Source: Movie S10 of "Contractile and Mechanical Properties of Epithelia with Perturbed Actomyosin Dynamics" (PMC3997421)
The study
The authors film living Drosophila embryos during dorsal closure, when a dorsal gap in the epidermis, covered by an epithelium called the amnioserosa, is closed. They alter myosin or actin regulation in the amnioserosa and examine cell shape, contraction, response to laser cuts, and the cytoskeleton.

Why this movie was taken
It is one of a set comparing actin or myosin reporters in wild-type and altered embryos. Here the amnioserosa driver expresses a constitutively active Myosin Light Chain Kinase (ASGal4/UASctMLCK), intended to raise myosin phosphorylation. No laser cut is described for this movie. The embryo carries E-cadherin-GFP (cell-cell junctions) and zipperYFP (non-muscle Myosin II heavy chain). The colours are not stated; red is probably E-cadherin and green probably myosin, with overlap yellow. Single panel; 60 frames, 15 s apart, about 15 min in total. Scale bar 10 µm. No clock is printed, and the exact stage and orientation are not given.

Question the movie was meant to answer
Where is myosin in amnioserosa cells expressing active MLCK, and how do its distribution and the cell outlines behave over time?

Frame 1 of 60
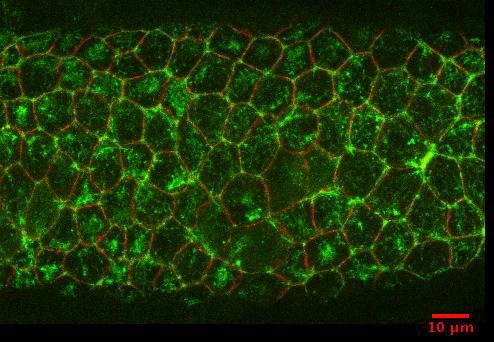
The amnioserosa is a thin epithelial sheet spanning the dorsal gap, and its cells help pull the flanking epidermis together. E-cadherin joins neighbours at apical junctions, while non-muscle myosin II (Zipper) pulls on actin both along those junctions and in a meshwork beneath the apical surface. In wild-type amnioserosa, apical myosin foci assemble and dissolve over 1.5–6 min, so cells contract and relax (PMC4656187), often with wavy outlines. MLCK phosphorylates the myosin regulatory light chain, promoting filament assembly and motor activity. Earlier work with this transgene found premature contraction and a stiffer, more solid-like sheet (PMC4656187), so the movie asks where myosin then sits and whether it still cycles.

At the start, the sheet is intact and probably under considerable tension: most cells are compact polygons roughly 10 µm across, with mostly straight or gently curved junctions. Myosin occupies both pools, as apical specks and patches and along many junctions, where it overlaps E-cadherin. Its loading is uneven: some cells hold dense apical foci while neighbours are nearly clear, so the kinase has not made the cells uniform, perhaps because they are at different contractile phases. Myosin is also concentrated at several vertices. One thick rod at a junction is exceptionally bright in both markers, so it may be a loaded edge or a foreign body lying against one. A single frame cannot show whether these accumulations are pulsing or persistent.

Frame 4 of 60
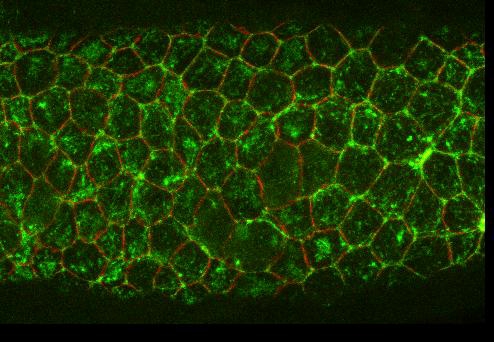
Active MLCK has not locked the apical myosin in place: over these 45 s the medial meshwork redistributes while most of the junctional network barely changes. In the middle of the sheet, one cell loses the dense focus it held beside its lower junction, while nearby cells gain medial patches. Other patches only shift or change shape, so cells are assembling and dismantling myosin out of step with one another. This fits local filament turnover, probably because phosphatase activity and actin remodelling still oppose the kinase, but it is too short to establish a repeating pulse.

Several larger central cells have mostly smooth, weak apical myosin, although one of the lower ones gathers a small focus that fades back to haze. They may be relaxed and stretched by stronger neighbours, or bulging so that the image catches cytoplasm. Stretch is the better fit for the right-hand cell of the upper smooth pair: its apex widens by about a third while the cell capping the pair narrows by about 15%. E-cadherin contacts stay continuous, so the sheet exchanges area between neighbours without tearing.

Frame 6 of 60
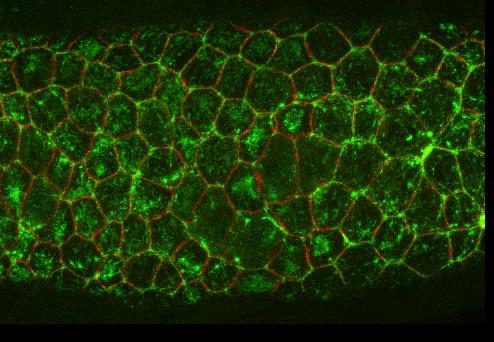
Individual cells are now coupling a medial myosin surge to apical contraction. In the middle of the sheet, the cell beside a large, myosin-poor neighbour held only scattered specks, then assembled a broad apical patch within 30 s, mostly in the last 15 s. Its apex loses about a fifth of its area as the patch appears, and their shared E-cadherin junction looks thicker and more irregular, as if slack membrane is bunching. Myosin probably pulls the junction inward through the actin meshwork.

Just above, the cell capping the upper smooth pair also becomes smaller while its established focus rearranges into a partial ring, and the cell lying between these two contractors loads a dense patch and narrows by a similar fraction. The smooth cell beside all three keeps its area as its borders bow toward them, while its right-hand partner widens by about a fifth. Weaker cells are therefore probably stretched by stronger ones. Elsewhere, a cell adds a central focus to its peripheral patch, so activity remains asynchronous.

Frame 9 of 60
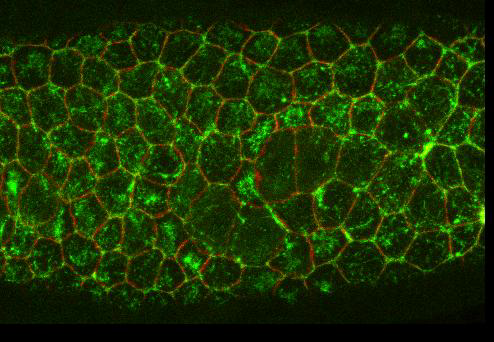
Contraction in the middle of the sheet now deepens and hands area to weaker neighbours. The cell that surged earlier draws its apex into a narrow wedge, losing nearly another third of its area while its medial myosin stays dense. The cell above, which held the partial ring, flattens by a similar fraction over the same 45 s. The two smooth, myosin-poor cells beside them spread into the space, and their borders bow outward toward the contracting cells. This strengthens the idea that they are passively stretched, though internal pressure could help round them. E-cadherin stays thick at the wedge's edge, so the junction is probably folding faster than its membrane is removed.

Nearby, myosin condenses into a crescent at one cell's corner and a thin arc across another's apex, while a focus in a lower cell loosens into scattered patches. Thus turnover continues despite active MLCK.

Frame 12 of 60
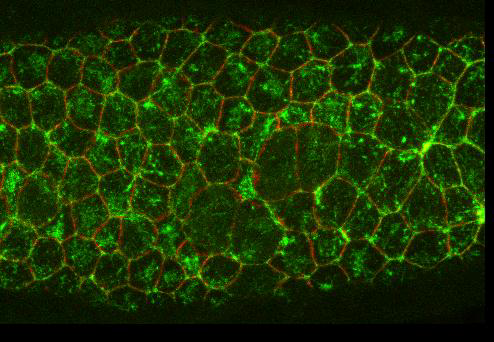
Medial myosin is now coming apart in several cells as it assembles in others, the clearest sign yet that active MLCK leaves turnover intact. In the middle of the sheet, the arc across one apex dissolves within 15–30 s, and left of the smooth cells, one cell's peripheral crescent breaks into specks while its rounded outline becomes more angular. Meanwhile, a lower cell gathers scattered specks into a fibrous band, and an upper cell forms a streak. Local phosphatase activity or actin disassembly could release these networks despite the kinase.

The wedge-shaped cell behaves differently: its dense myosin persists and its apex keeps closing at the same fractional pace, losing nearly another third of its area. The flattened cell above stays compact without closing further, while the cell lying between the two starts to thin its patch and reopen slightly. The left-hand smooth neighbour keeps spreading. Three adjoining contractors are thus already at different phases: closing, holding and releasing.

Another cell's corner crescent draws against its junction, while the diagonal junction beside a smooth cell loses myosin without clearly shortening. Junctional myosin therefore also remodels, and its abundance alone does not predict edge contraction.

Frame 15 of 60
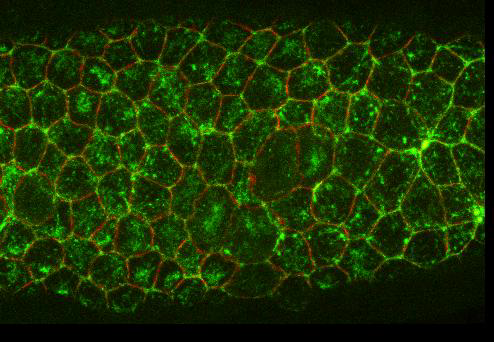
The smooth, stretched cells are now building medial myosin of their own while contracted neighbours let go, so roles in the central group are starting to reverse. The right-hand cell of the upper smooth pair gains a faint apical haze first, then condenses it into a patch over about 30 s and loses nearly a fifth of its area. The left-hand cell of the lower smooth pair condenses a medial band and narrows by about as much, so these cells are clearly capable of contraction. Stretch may have triggered the assembly, but an internal cycle could produce the same timing.

The flattened cell capping the upper pair loses its dense myosin within 15–30 s and then widens by about a quarter, so its contraction is reversing. The wedge cell's myosin also thins, but it stays narrow and only just begins to reopen, its E-cadherin edge still thickened; relaxation may lag myosin loss. The upper pair's left-hand cell remains myosin-poor, so even adjoining stretched cells do not respond together. Active MLCK thus still permits release and reassembly.

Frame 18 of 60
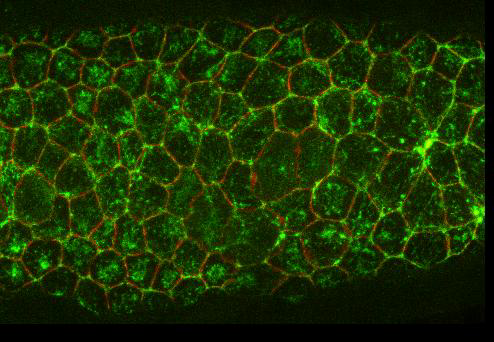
The wedge cell has now completed a contraction–relaxation cycle: its medial myosin thins to sparse specks by 30 s and its apex reopens, roughly two to three minutes after its surge. This supports the idea that relaxation follows myosin loss, and shows that active MLCK does not prevent release here. The cell widens mainly away from the upper smooth pair, so its left-hand neighbours probably yield more easily. The E-cadherin edge facing the pair stays thick, so bunching outlasts the pull; a tilted junction could look similar.

The flattened cell also reopens into an almost myosin-free polygon, pushing its border back toward the pair. The pair's right-hand cell disperses its patch within 30–45 s and stops narrowing, about a quarter smaller than before that patch formed, whereas the left-hand cell forms only a small focus. The narrowing may combine its own pull with the re-expansion of the cell above. Beside the reopened cell, a neighbour condenses diffuse myosin against its junctions and narrows slightly, so activity moves between cells, possibly encouraged by stretch.

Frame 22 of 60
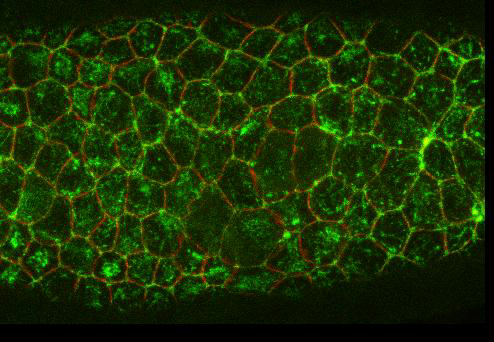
Contractile activity moves between neighbours again, and at the far left the exchange is nearly reciprocal. The large, rounded, smooth cell there first fills with a fine apical myosin haze that sharpens over 30–45 s into a dense meshwork. Its outline narrows and turns angular, while the myosin-rich cell on its outer side clears and widens. Stretch-triggered assembly would fit, but an unlinked cycle in each cell would look similar.

The wedge cell keeps reopening, and its E-cadherin edge finally thins, supporting slack membrane unfolding slowly after the pull ends. The cell above it builds a medial streak over the last 30–45 s and narrows by about a fifth. In the lower smooth pair, one cell loses its haze as the other gains a broad patch, with little area change.

Beside the bright rod toward the right, myosin draws out along the border as the adjoining cell's apex clears, so the junctional pool there remodels too, probably because pull from that apex has eased.

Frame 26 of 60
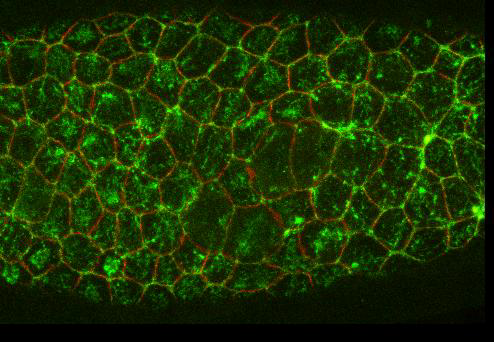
Several cells are starting what looks like a second contraction, so active MLCK permits repeated cycles as well as a single release. The cell capping the upper smooth pair, probably the one that flattened earlier, gathers a medial patch over 30–45 s and flattens again. The wedge cell regains apical specks and narrows slightly as its E-cadherin edge bunches once more, about five minutes after its first surge; the thinning I noted there was therefore brief.

Assembly and contraction remain loosely coupled. In the lower smooth pair, one cell's patch sharpens into a streak, then fades within a minute; an adjacent E-cadherin edge thickens, but its area barely changes. On the left, several neighbours condense diffuse myosin into compact foci over 30–45 s, also with little narrowing, perhaps because surrounding cells pull back.

The far-left smooth cell, by contrast, loses its meshwork and widens, matching relaxation after myosin loss.

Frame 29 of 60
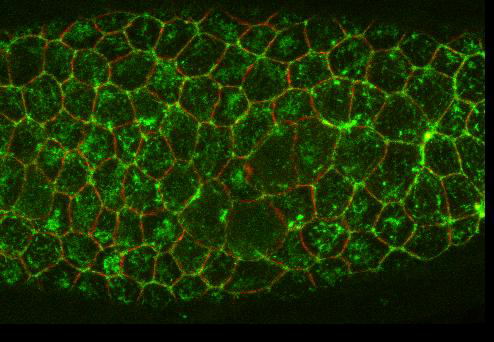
Contraction in the central group passes on again, with myosin dispersing in some cells as it assembles next door. The cell capping the upper smooth pair disperses its compact patch into haze over about 30–45 s but stays narrow, so relaxation again lags myosin loss. The cell to its left also loses its streak and broadens by nearly a tenth. Meanwhile the wedge cell gathers its specks into a patch against the still-bunched E-cadherin edge and keeps narrowing, and the pair's right-hand cell develops a faint haze. Local pull may prompt neighbours to assemble myosin, but unlinked cycles could overlap this way.

In the lower smooth pair, the right-hand cell clears while the left-hand one compacts its streak into a small focus near their border, without obvious narrowing. Farther right, a small cell condenses sparse specks into a branched focus within 30 s, again with little area loss, so assembly may not pull effectively when neighbours resist. Myosin stays heavy on the border beneath the two cells to the right of the cap, so some junctional loading outlasts these medial patches.

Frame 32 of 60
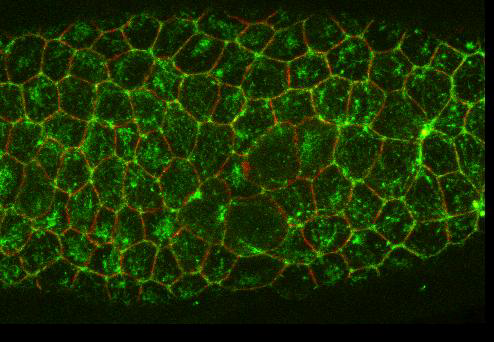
Junctional myosin proves able to disassemble almost as fast as the medial meshwork. Just right of the upper smooth pair, the dense myosin on the border beneath two adjoining cells thins to scattered specks over 45 s while E-cadherin stays continuous, and the left-hand of those cells gains medial specks. Myosin may be exchanging between the pools, although independent disassembly and assembly would look the same. Active MLCK therefore does not fix myosin on junctions any more than it does in the apical meshwork.

The pair's right-hand cell condenses its haze into a medial patch within 15–30 s, which then spreads. It loses about 15% of its area as its smooth partner bulges toward it, so even this loosely built network pulls its borders in. The small cell farther right loses its branched focus, while the wedge cell keeps its patch and bunched edge.

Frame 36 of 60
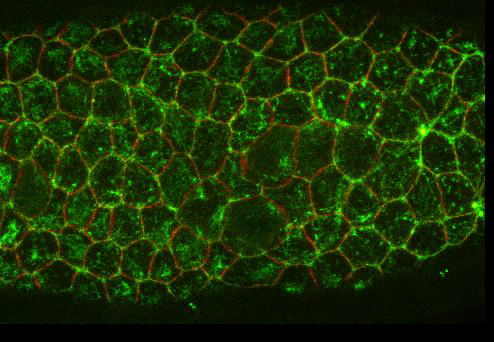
Medial activity passes across the upper smooth pair, with disassembly in one cell preceding assembly in the other. The right-hand cell's patch spreads into haze within about 30 s and fades, leaving a little myosin at its upper edge; its apex reaches its narrowest as the haze spreads, then begins to widen. The long-inactive left-hand cell then builds a small focus beside their shared border in the last 15–30 s, without changing area. The sequence could reflect mechanical coupling, but independent cycles remain possible.

The wedge cell also loses its dense patch, while its thick E-cadherin edge only begins to draw out, again suggesting that membrane unfolds after myosin release. Below the pair, a cell's central patch reorganises into a fibrous band along its right-hand junction.

Beneath the two upper cells, the remaining myosin regathers as a small compact mass at their shared vertex, but the border beside it stays thinly loaded. Junctional myosin there is being repositioned rather than fully restored.

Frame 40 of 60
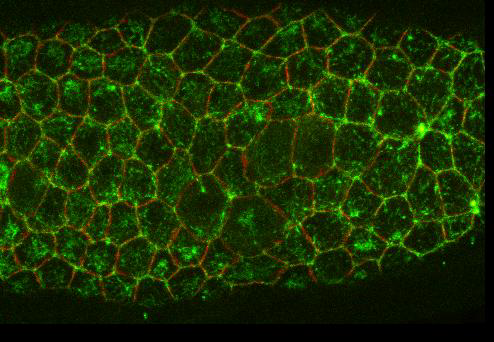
The lower smooth pair now swaps activity. The left-hand cell loses its apical haze and much of the myosin along their shared border, then rounds up and widens modestly as its load eases. The right-hand cell fills with haze within 15 s, condenses it into a compact focus by 30 s, then lets it fray by 60 s. Its area barely changes, so this pulse probably ended before the network gripped the junctions, or neighbours resisted it.

In the upper pair, the left-hand cell's new focus spreads toward the shared border and disappears within 15–30 s, an even briefer attempt, while its now myosin-poor partner reopens by nearly a fifth. The cell capping them regains medial myosin and flattens a third time. The cell above the wedge cell gathers scattered peripheral myosin against one junction and keeps it dense, while that E-cadherin edge curls, as expected if local pull buckles it.

The cluster beneath the two cells to the upper right thins further, a crescent inside the left-hand cell first flattening against the junction, so this border is a site of repeated remodelling.

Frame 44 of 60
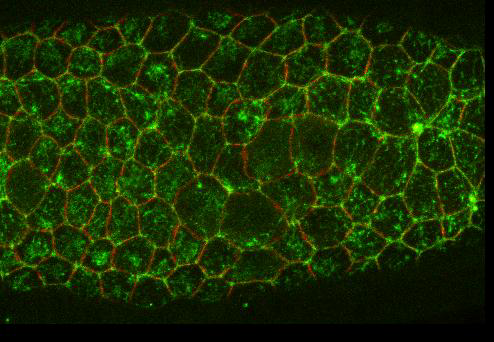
The lower smooth pair trades activity again. The right-hand cell's frayed focus spreads within 15 s, regathers off-centre near its lower junction by 30 s, and is nearly gone from the apex by 60 s, leaving myosin along that edge. The left-hand cell meanwhile refills with haze over the last 30–45 s. The residual network may be drawn onto the junction as its other attachments fail, but local disassembly and reassembly would look alike. Neither cell changes area much, so these pulses exert little net pull.

The cell above the wedge cell redistributes its one-sided patch into several more central foci and becomes rounder, its E-cadherin edge still curved, which suggests more evenly distributed pull. In the upper left, another cell condenses diffuse myosin into a compact focus over 30–45 s with at most slight narrowing.

Toward the right, a larger cell clears the streaks beneath its upper junction while the junction itself stays continuous, so myosin lying just under a border can also be dismantled within a minute despite active MLCK.

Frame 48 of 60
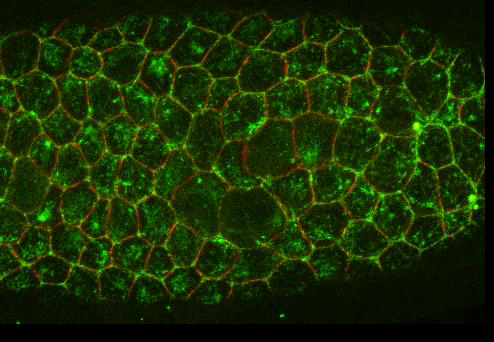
The upper smooth pair starts another pulse, this time in the right-hand cell. Within 30 s a speckled cluster appears near its lower junction, then condenses into a focus by 45 s and fans upward by 60 s. The apex loses nearly a fifth of its area, most visibly at the lower end, so this off-centre network grips the nearby junctions. The cell capping the pair reopens by more than a quarter at the same time, taking up some of the space.

The cell above the wedge cell relaxes as its central foci disperse and myosin concentrates along the junction facing the pair. Its apex widens and its curled E-cadherin edge straightens. Sweeping of the meshwork onto the junction or separate loss and assembly would fit. The wedge cell's edge stays thick despite sparse nearby myosin, so a tilted junction now seems as likely as bunching.

Beside the far-left smooth cell, a cell condenses a dense patch within 30 s and narrows by about a fifth, showing the same coupling in an ordinary, myosin-rich cell.

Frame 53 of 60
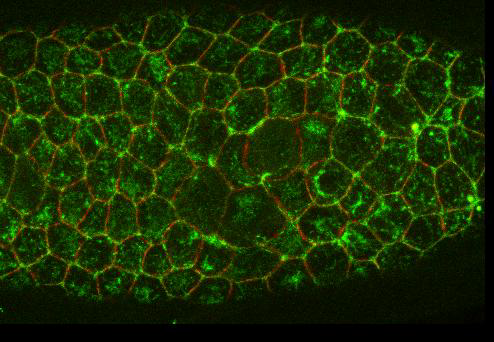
Medial myosin can travel across a cell during one pulse, as the right-hand cell of the upper smooth pair shows. Its focus near the lower junction stretches into a column within 15–30 s, then regathers near the opposite end by 60–75 s. The apex keeps narrowing and is now about a third smaller than before the pulse, fitting a flowing, contracting network, although assembly ahead and disassembly behind would look similar.

The cell below it turns scattered specks into an inner arc by 30–45 s, then a dense crescent around a myosin-poor centre. Its outline widens by about a sixth instead of shrinking. A domed apex crossing the image plane would explain both the ring and the widening; a network poorly coupled to the junctions, with the contracting neighbour pulling it open, is the alternative. In the lower pair, the right-hand cell loses an edge cluster and starts a separate central patch, while its partner clears.

The far-left cell that contracted last time keeps its dense patch for most of the minute and stays narrow; the patch only begins to thin at the end.

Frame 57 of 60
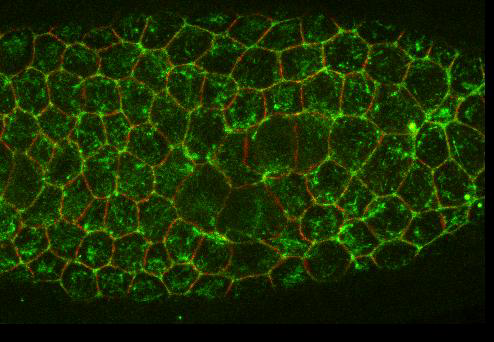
Contracted apices release their load this interval as medial networks break up in several cells, while others take over. In the upper smooth pair, the right-hand cell's displaced focus spreads within 15 s, fades to haze by 30 s and is nearly gone by 45–60 s. The shared E-cadherin border, previously bowed into that cell, straightens as the apex widens by more than a tenth, fitting an easing of its pull. The cell capping the pair and its left-hand neighbour meanwhile regain medial myosin and narrow.

The cell below the pair breaks its crescent into specks over 30–60 s, becomes more angular and draws in by about a tenth. Piecemeal loss shows the myosin network itself dismantling; the shrinking outline would also fit a dome subsiding. In the lower pair, the right-hand cell's central patch sharpens within 15 s, then fades by 60 s with little area change.

Toward the upper left, a narrow, myosin-dense cell clears and widens by about a fifth, while its right-hand neighbour gains myosin, and the far-left cell that contracted earlier loses its patch and reopens. Nearer the lower margin, another cell gathers myosin into one corner as its centre empties. Active MLCK therefore still permits rapid release and local redistribution late in the movie.

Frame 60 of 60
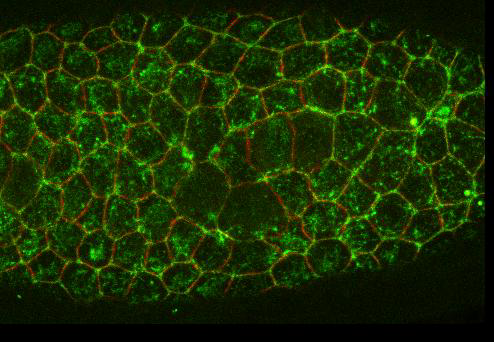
Myosin near one junction compacts onto it while other apices start new pulses, so cycling continues to the end. Right of the centre, a cell gathers the broad band beneath its upper-left junction into a streak along the border by 15–30 s, then its apex clears and rounds up, as expected if pull eases. The upper smooth pair trades activity again: the right-hand cell loses its haze, its upper junction loads, and its apex reopens by more than a quarter. The left-hand cell gains specks near the shared border, whose upper end bows toward it, and narrows by about a tenth. Lower left, a cell condenses specks into a dense focus by 30 s with little area change.

The brightest spot at a vertex toward the right is by now plainly a round body, bright in both markers and set beside the junctions; it is probably a vesicle or debris, so it says nothing about junctional myosin.

Over 15 minutes, active MLCK permits asynchronous, reversible pulses without net contraction of the sheet: the summed area of the cells that can be followed ends within a few percent of where it began.

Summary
The amnioserosa generates tension through myosin networks beneath its apical surfaces and along E-cadherin junctions. With active MLCK expressed, both pools were present throughout, and the sheet stayed continuous. Medial networks assembled and dissolved out of step between cells. From about 1:15 to 2:45, one central cell built dense medial myosin and closed into a narrow wedge while myosin-poor neighbours spread beside it. By 4:15 its network had thinned and its apex was reopening. It contracted again from about 5:15, losing nearly a third of its area by 8:00. The cell capping the upper smooth pair narrowed four times, about 4 min apart (narrowest near 2:30, 6:30, 10:15 and 14:15). The right-hand smooth cell of that pair lost a quarter to a third of its area near 4:00, 8:00 and 13:15, reopening each time. A far-left cell narrowed around 11:30 and reopened after 13:15. Some pulses did little, notably those in the right-hand cell of the lower smooth pair. New foci still formed at 14:45, yet the summed area of 60 tracked cells changed by only about 2%. Adjoining cells often alternated, but across the sheet neighbours' areas were only very weakly opposed (mean correlation about -0.1) and their myosin levels were uncorrelated, so mostly independent cycles fit better than a general hand-over of tension.

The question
Largely answered, without strict controls. Myosin occupies apical specks, foci, bands and haze, and overlaps E-cadherin along many junctions (frames 1, 12, 29, 44, 60). GFP–YFP signal crossover could exaggerate the junctional overlap. Medial myosin is dynamic: it surges and narrows a cell in frames 6–12, clears in frames 15–18 and reassembles in frames 26–29. Area and medial myosin vary in opposite directions in 50 of 60 cells (median correlation -0.47), so pulses usually do contract cells. Outlines are nearly straight-sided polygons. Junctional myosin also remodels (frames 29–36).

The study's wild-type movie of the same reporters differs. Its cells are larger (median about 280 against 105 µm²), more of its junctions are wavy, and discrete myosin foci appear in otherwise smooth apices. Area and myosin are more tightly opposed there (median -0.66), and area cycles look shorter (median about 3.75 min against 5.5 min). Active MLCK thus probably leaves cells small, straight-edged and still pulsing, perhaps more slowly and with looser coupling. This agrees with premature contraction and stiffer cells reported earlier (PMC4656187). It rests on one embryo each, only 15 wild-type cells and unmatched stages, and neither movie reports myosin phosphorylation.

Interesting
1. *Four large, smooth cells behave more like wild-type cells than their neighbours do* (frames 12–60). They are larger, with smooth apices and discrete transient patches, and three of them can narrow or spread by a fifth or more. They may express less kinase, or be stretched. The difference is clear, its cause uncertain. Tagging the kinase, measuring phosphorylated light chain and cutting neighbouring cells would separate these.

2. *Some pulses narrow a cell and others do not.* Myosin travelling across one smooth apex went with a loss of about a third of its area (frames 44–53), yet the lower right smooth cell pulsed repeatedly with little change, and the cell below the upper pair widened as it formed a ring (frames 48–53). Weak coupling, resisting neighbours or a domed apex could explain the failures. I am moderately confident of the mismatch. Imaging actin with volumetric E-cadherin, then isolating cells by laser, would test these.

3. *Steep junctions look slightly E-cadherin-rich and myosin-poor* (frames 12, 29, 60). The myosin-to-E-cadherin ratio differs by only about 6% between steep and shallow junctions, and by about 11% in the same sense in the wild-type movie, so it is not evidence of polarity caused by the kinase. Polarised excitation could produce it; the two channels are aligned to within a fraction of a pixel. Rotating the embryo and imaging single-reporter controls would test it.

